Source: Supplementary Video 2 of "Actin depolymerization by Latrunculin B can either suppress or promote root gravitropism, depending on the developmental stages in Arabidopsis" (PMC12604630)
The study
The authors treat Arabidopsis thaliana seedlings with Latrunculin B, a drug that depolymerises actin filaments, and compare gravity responses of newly germinated (1.5-day-old) and mature (5-day-old) primary roots, looking at bending, cell elongation, actin organisation and the starch-containing plastids (amyloplasts) of root cap columella cells.

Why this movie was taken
It is the Latrunculin B-treated counterpart of Supplementary Video 1, which shows a normally cultured root cap. It is a fluorescence time series of a root cap, in a single green channel and a single panel. The text uses it to look at amyloplasts; the fluorescent marker, root age, genotype and drug dose are not stated for this movie (elsewhere the paper uses a plastid marker, tpFNR:mEosFP, and 100 nM or 1 µM drug for 1 h). There are 40 frames; the printed clock runs from 0 to 134.082 s, about 3.4 s per frame. Scale bar 10 µm.

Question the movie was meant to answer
How do amyloplasts in root cap cells behave over about two minutes when actin filaments have been disrupted, compared with an untreated root cap?

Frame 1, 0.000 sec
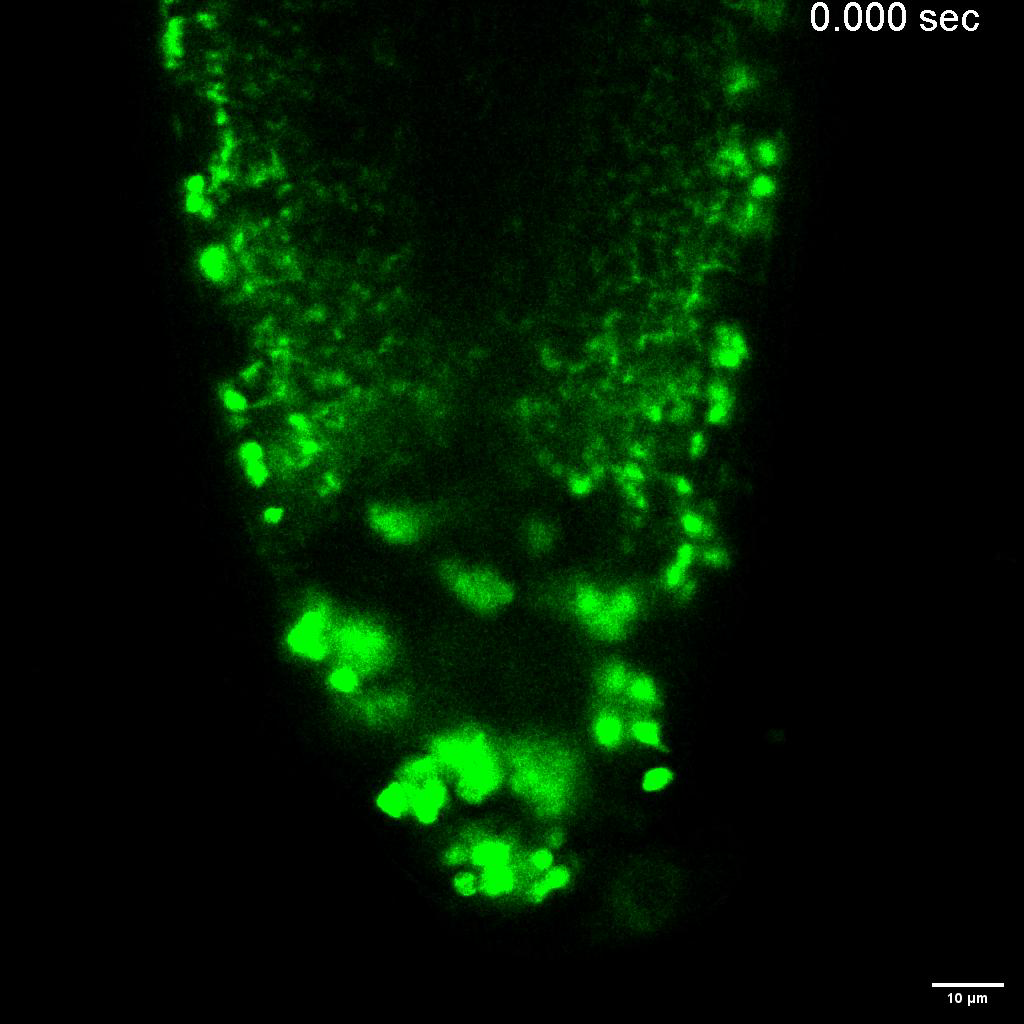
The root cap's columella cells are gravity sensors: their starch-filled amyloplasts are denser than the cytosol and settle onto the lower side of the cell, where contact with membranes and signalling proteins is thought to redirect auxin flow and bend the root. Work in other plants and in untreated cells shows that amyloplasts are not simply sinking stones; actin filaments and myosin jostle, carry and tether them. Latrunculin B sequesters actin monomers so filaments are lost, and the movie asks how much amyloplast movement remains without them.

The signal probably reports plastid stroma, although the marker is not stated. Columella cells at the tip hold plump plastids, roughly 3–5 µm across, crowded into one cluster per cell or so; a plastid near the tip has a dim core, as expected if starch excludes a stromal protein. Lateral root cap cells along the flanks carry looser groups, while the younger tissue behind contains much smaller, partly thread-like plastids. One flank plastid is drawn into a point, possibly a stromule.

The clustering fits weakened actin support, but amyloplasts also cluster when they sediment normally. Gravity's direction is not given, and a single frame cannot show mobility.

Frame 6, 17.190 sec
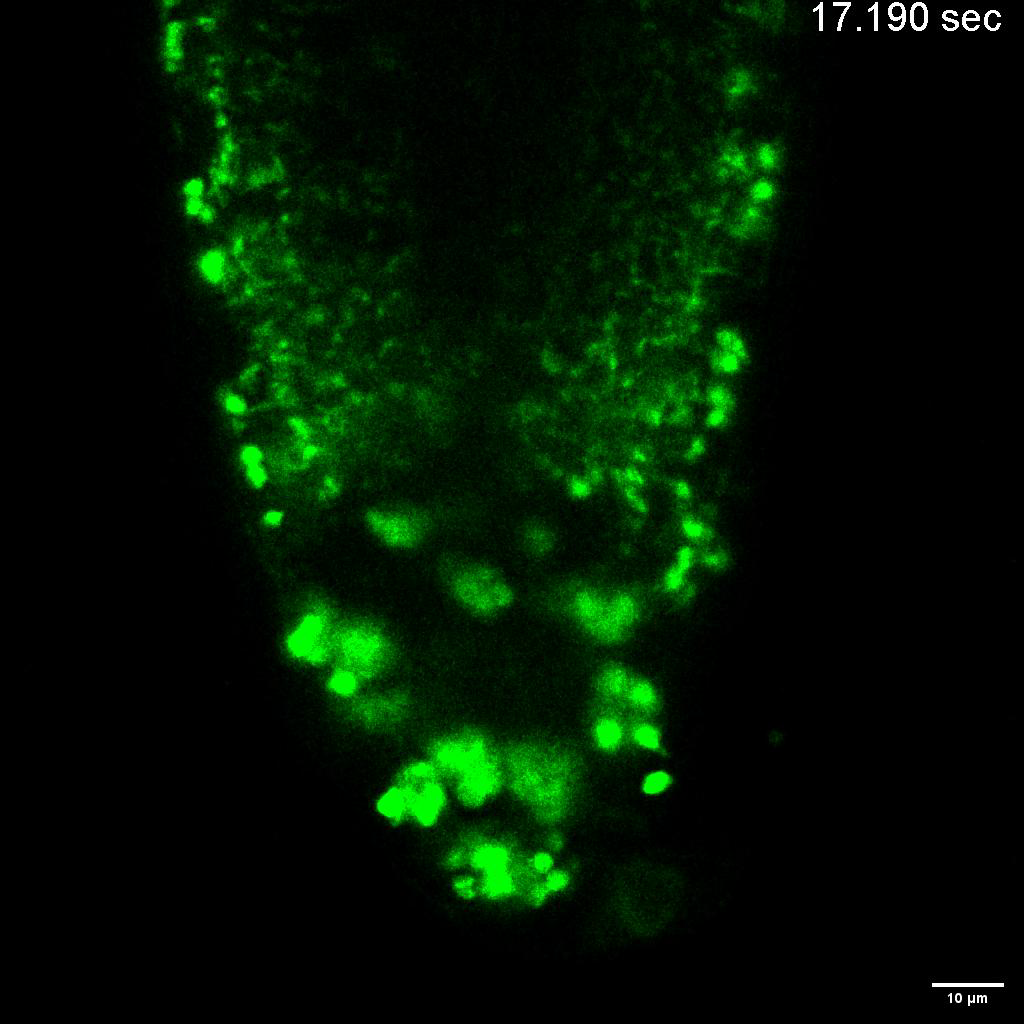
The amyloplasts stay almost locked in place for these 17 seconds. Each columella cluster keeps the same members in the same arrangement: the four plastids on one flank still form their square, the lone plastid beside them keeps its distance, and no plastid leaves or joins a group. The whole root shifts together by roughly half a micrometre, so that shift is drift or slow growth rather than organelle transport. The tip plastid with the dim core keeps it, now drawn as a dark cleft, as expected if a starch grain displaces the stromal marker.

Myosin-driven organelle runs in plant cells often reach a micrometre per second or so, which would show easily here, so such carrying is absent or rare. Lost actin tracks could explain this, but intact columella cells may not show such runs either: untreated Arabidopsis amyloplasts mostly rattle in small steps inside local cages, with only occasional larger moves (PMC5049384). Plastids already resting on a cell's lower side could also look still. The pointed flank plastid keeps its tip, so that projection is not a momentary deformation.

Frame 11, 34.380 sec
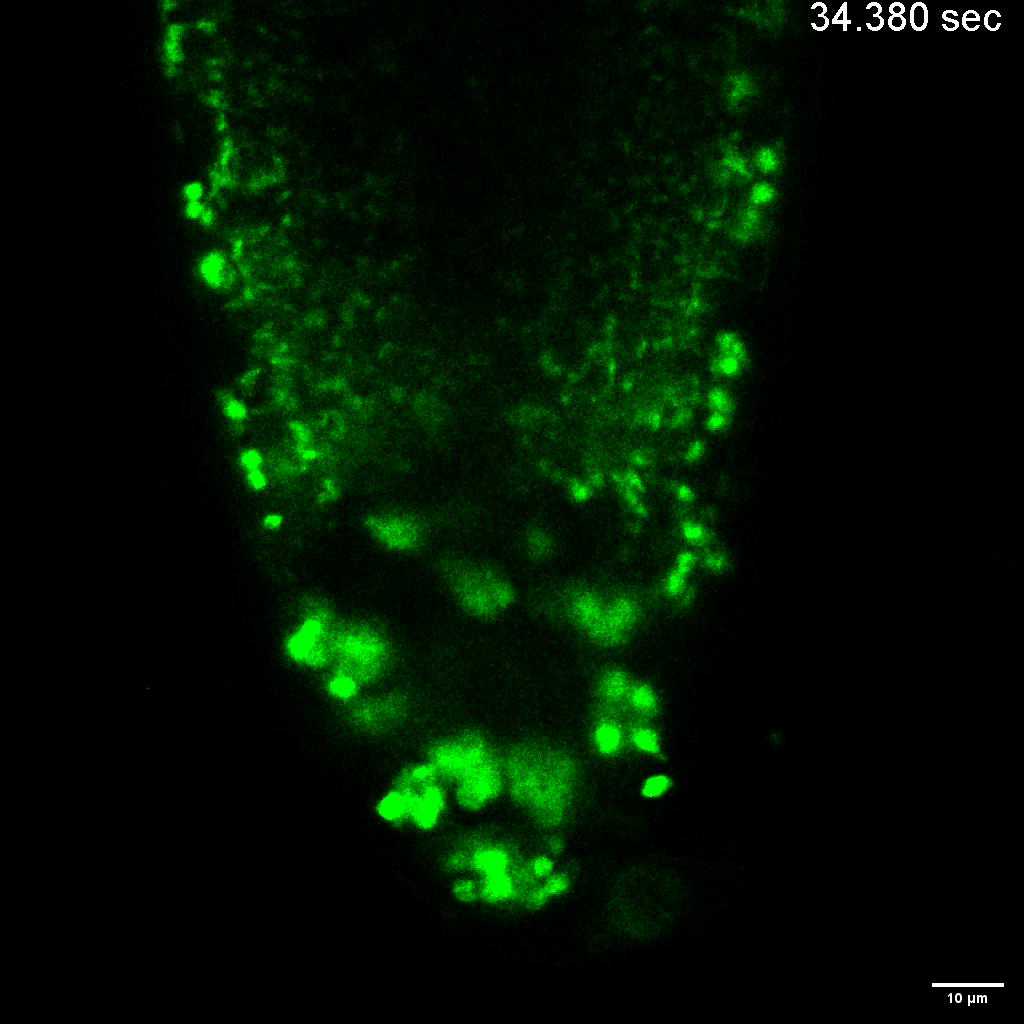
The amyloplasts remain parked, so about 34 seconds have now passed without directed transport or obvious shuffling. The flank square and its solitary neighbour keep their spacing to within a few tenths of a micrometre, and most deeper columella groups keep their outlines. One deep group near the centre is the exception: it lags the shared movement by about a third of a micrometre and its rootward side begins to show a dim extension, either a plastid easing backward or one entering focus. Any remaining jostling elsewhere is too small or too fast to resolve at this sampling. The pointed projection persists too, so this plastid can hold its shape over this period.

The whole cap advances tipward by another half micrometre or so, with flank and columella plastids moving together. That is roughly 100 µm per hour, plausible for elongation farther up the root pushing the cap forward, although stage drift would look the same.

No cluster sinks relative to its neighbours. Reoriented Arabidopsis columella amyloplasts reach the new lower side in roughly 5 to 7 minutes (PMC10942638, PMC5049384), a speed of around a micrometre or more per minute, so these have probably already settled or are held by crowding or the surrounding cytoplasm. Stillness alone cannot separate that from lost actin-driven motion.

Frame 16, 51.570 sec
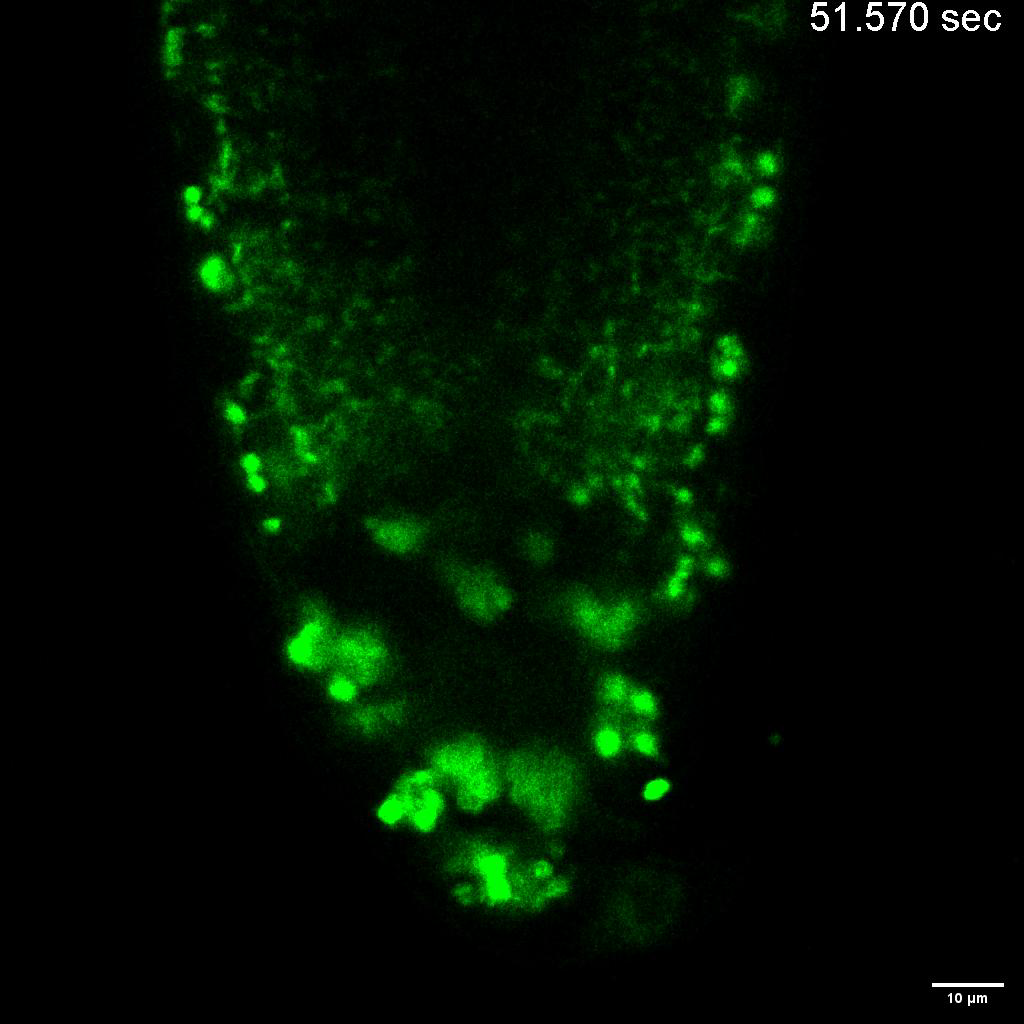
The amyloplasts still do not change places, extending the stillness to about 52 seconds. The flank square, its solitary neighbour and nearly all columella clusters keep their arrangement, with no plastid carried off or sinking away from its group. The central deep group keeps spreading slowly toward the root, its rear edge now about a micrometre back from where it began; this could be slow creep of a plastid or one entering focus.

A second small plastid in the tip cluster now shows a dim core inside a brighter rim, joining the first, which still has its dark cleft. Both fit starch displacing a stromal marker; the second was near saturation before, so fading probably reveals a core that was already there. The cluster on the flank just behind the tip likewise resolves into a ring around a dim centre by about 45 s. The outer tip plastids dim faster than other plastids, and the pointed flank projection fades, so a slight focus shift or tilt is likely; true retraction remains possible.

The cap moves tipward as a unit by another half micrometre, while a faint speck outside the root barely moves. That mildly favours growth farther up the root over stage drift, though the speck may not be a fixed reference. Growth would mean the cells are alive, so the parked plastids would not reflect a dying root.

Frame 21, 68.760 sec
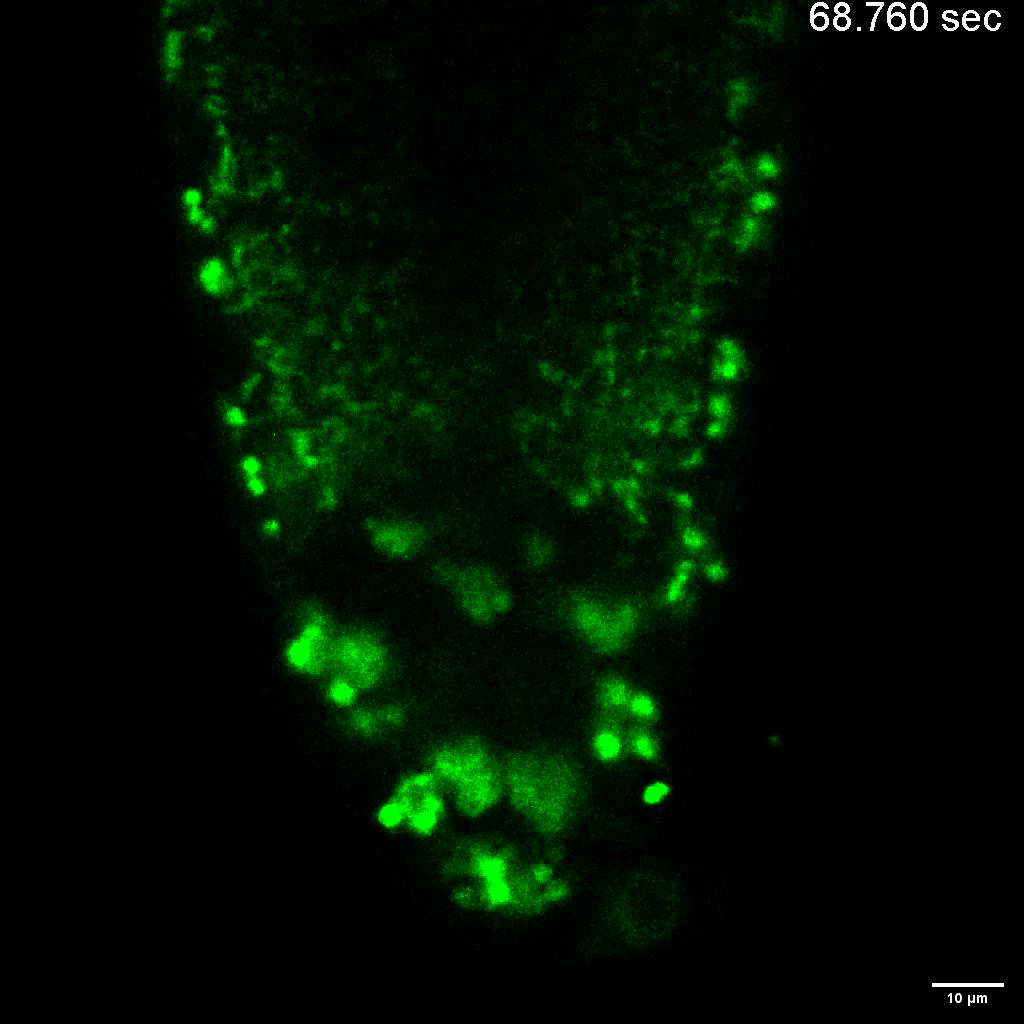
The plastids remain parked through 69 seconds, and the stillness is not confined to the heavy amyloplasts. In the columella, most clusters keep their outlines and the flank square and its solitary neighbour keep their spacing. Farther back, the paired plastids of the outer flank cells stay together, and the thread-like plastids of the younger tissue broadly hold their pattern. Settled starch would not readily explain stillness in these small plastids, but neither is it evidence for the drug: in the untreated companion root the same young plastids hold their pattern about as well. Any effect of lost actin transport has to be sought in the columella itself.

The central deep cluster is the one clear change, now reaching about 1.7 µm farther rootward than at the start. Its rootward part holds its brightness while the rest fades, so a plastid is either entering the focal plane or creeping out of the pile at about 1.5 µm per minute. That is far below motor speed and needs no actin track. The small tip plastid keeps its dim core, less sharply.

The cap advances about another half micrometre as a unit while the outside speck stays put. This steady pace is compatible with continuing growth, though drift remains possible.

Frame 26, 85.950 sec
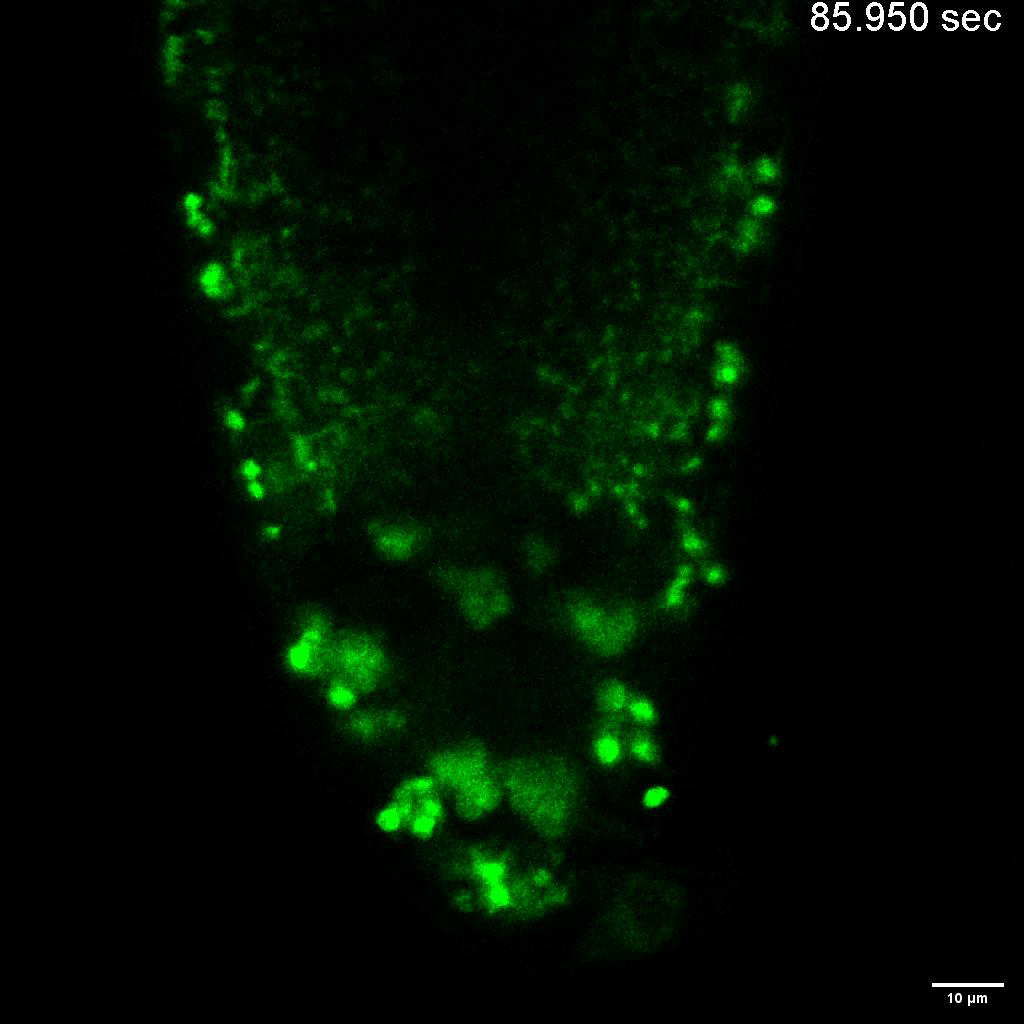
The amyloplasts remain caged in their clusters through 86 seconds, with only slight local shuffling. In the cluster on the flank just behind the tip, the ring of plastids shows its lobes still more separately, and the change amounts to a fraction of a micrometre while the bright plastid beside it holds its place. That could be passive settling or rotation, a small shift in focal depth, or fading of a near-saturated signal; nothing travels. The square group, its solitary neighbour and the thread-like plastids behind keep their arrangement.

In water, thermal motion alone would carry a free 4 µm particle several micrometres in this time. The plastids therefore probably sit in viscous, crowded cytoplasm, pressed against each other and the cell edge, which would hold them even without actin.

The cap advances another half micrometre, clearly more than the outside speck, in keeping with continued growth. The large, dim cell beside the tip keeps about 85% of its signal while typical plastids fall to about half and the outer tip plastids to a third. Its diffuse signal is therefore either entering focus or of another origin, such as autofluorescence, and the tip plastids are probably slipping out of focus rather than losing marker.

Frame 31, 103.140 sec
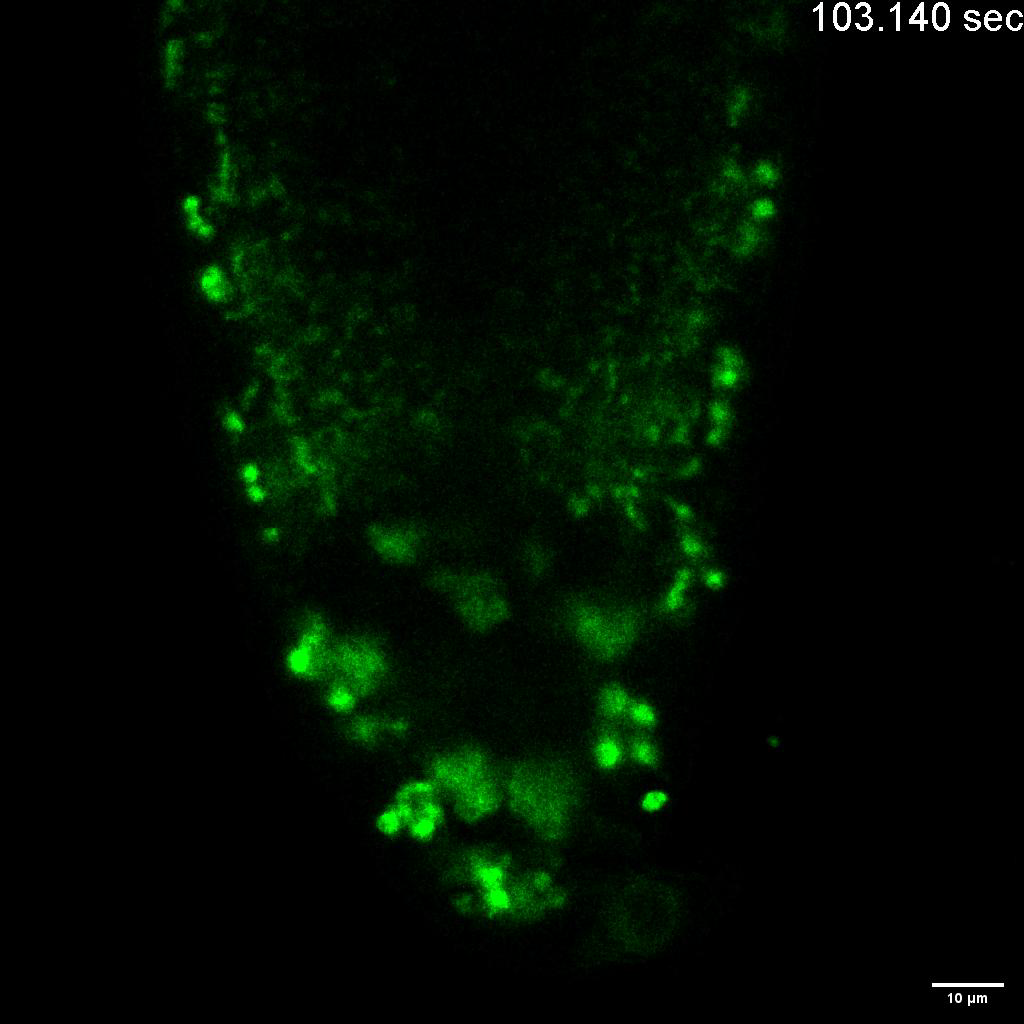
The amyloplasts go on holding their places to 103 seconds, so neither transport nor exchange between clusters resumes even briefly. The square group moves with its solitary neighbour, and most deeper columella clusters keep their outlines. The central deep cluster is the exception: its rootward part has become a broad band behind the main pile, about 2 µm farther back than the cluster's first edge, still explicable by slow creep or by a plastid entering focus. In the flank cluster just behind the tip, the plastids form a clearer ring around a dim centre. Its members stay in contact, so slight rotation, a shift in focal depth or fading of a saturated signal explains this better than active carrying.

The solitary plastid now looks faintly two-lobed. Its signal was saturated over about a third or more of its area until about 86 s, so fading has probably uncovered structure already there. Starch grains displacing a stromal marker, or two plastids touching, would give that look; division is unlikely to show so suddenly.

The cap again advances about half a micrometre, roughly 3 µm since the start. At this pace the root, if growing, is elongating slowly for a mature Arabidopsis root, but the untreated companion cap advances about as fast, so the pace does not point to the drug.

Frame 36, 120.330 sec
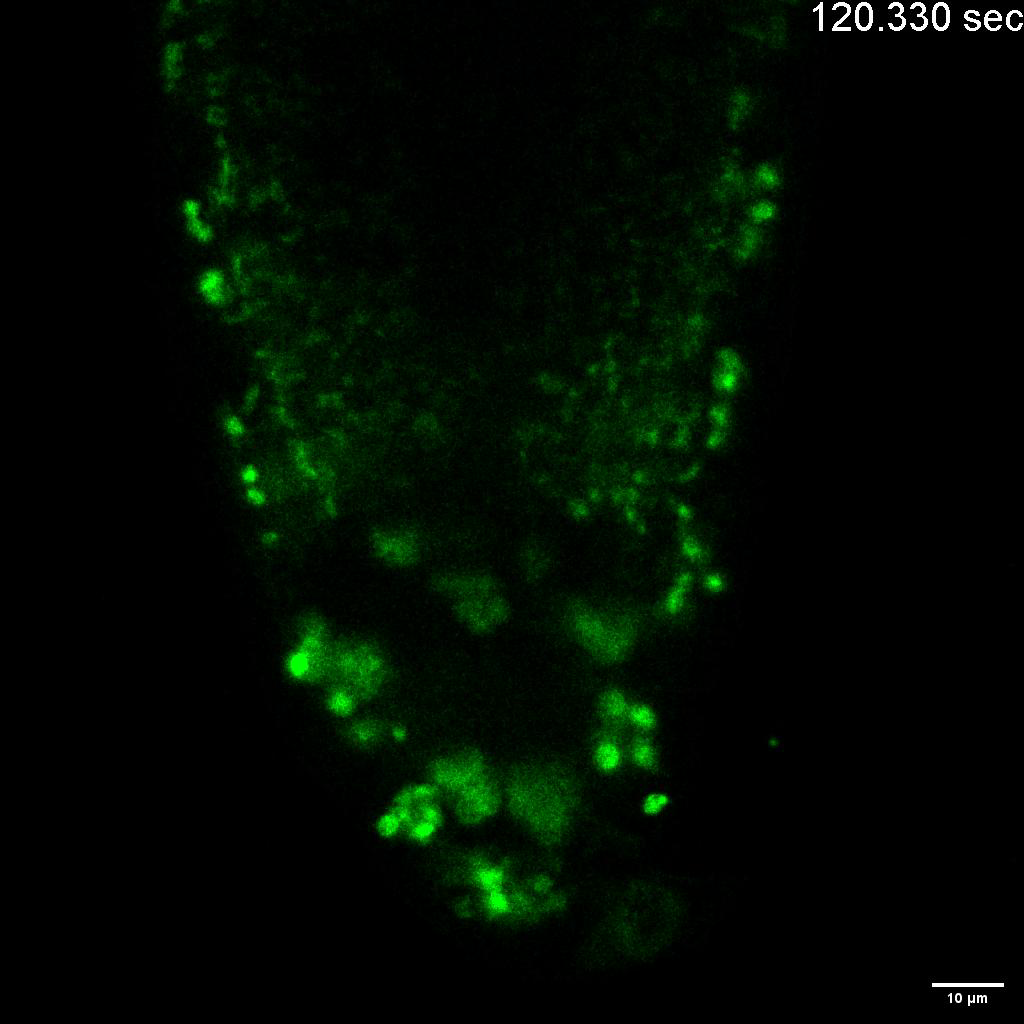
The amyloplasts stay caged through 120 seconds, but a small plastid structure on the flank changes. Beside a dim plastid between the two flank clusters, the tapering extension first fades, then at about 113 s, between one frame and the next, a separate small round body appears near where its end was, clearly brighter than the extension had been; it is still there now. A stromule could have thinned or pinched off, since actin helps anchor stromules in leaf cells of another plant (PMC5815851); equally, a small neighbouring plastid may have come into focus while the link left it. The abrupt brightening within 3.4 s fits entry into focus well. The body sits within about a micrometre of the old extension, so it needs no motor transport.

The solitary plastid keeps its two-lobed look, which makes a momentary flicker unlikely, and the ring-shaped cluster and the square keep their members. The central deep cluster now shows a distinct band behind its main pile. So the drug-treated cytoplasm still allows small local changes, while long-range plastid movement remains absent.

The cap advances another half micrometre against the nearly stationary outside speck, at an unchanged pace.

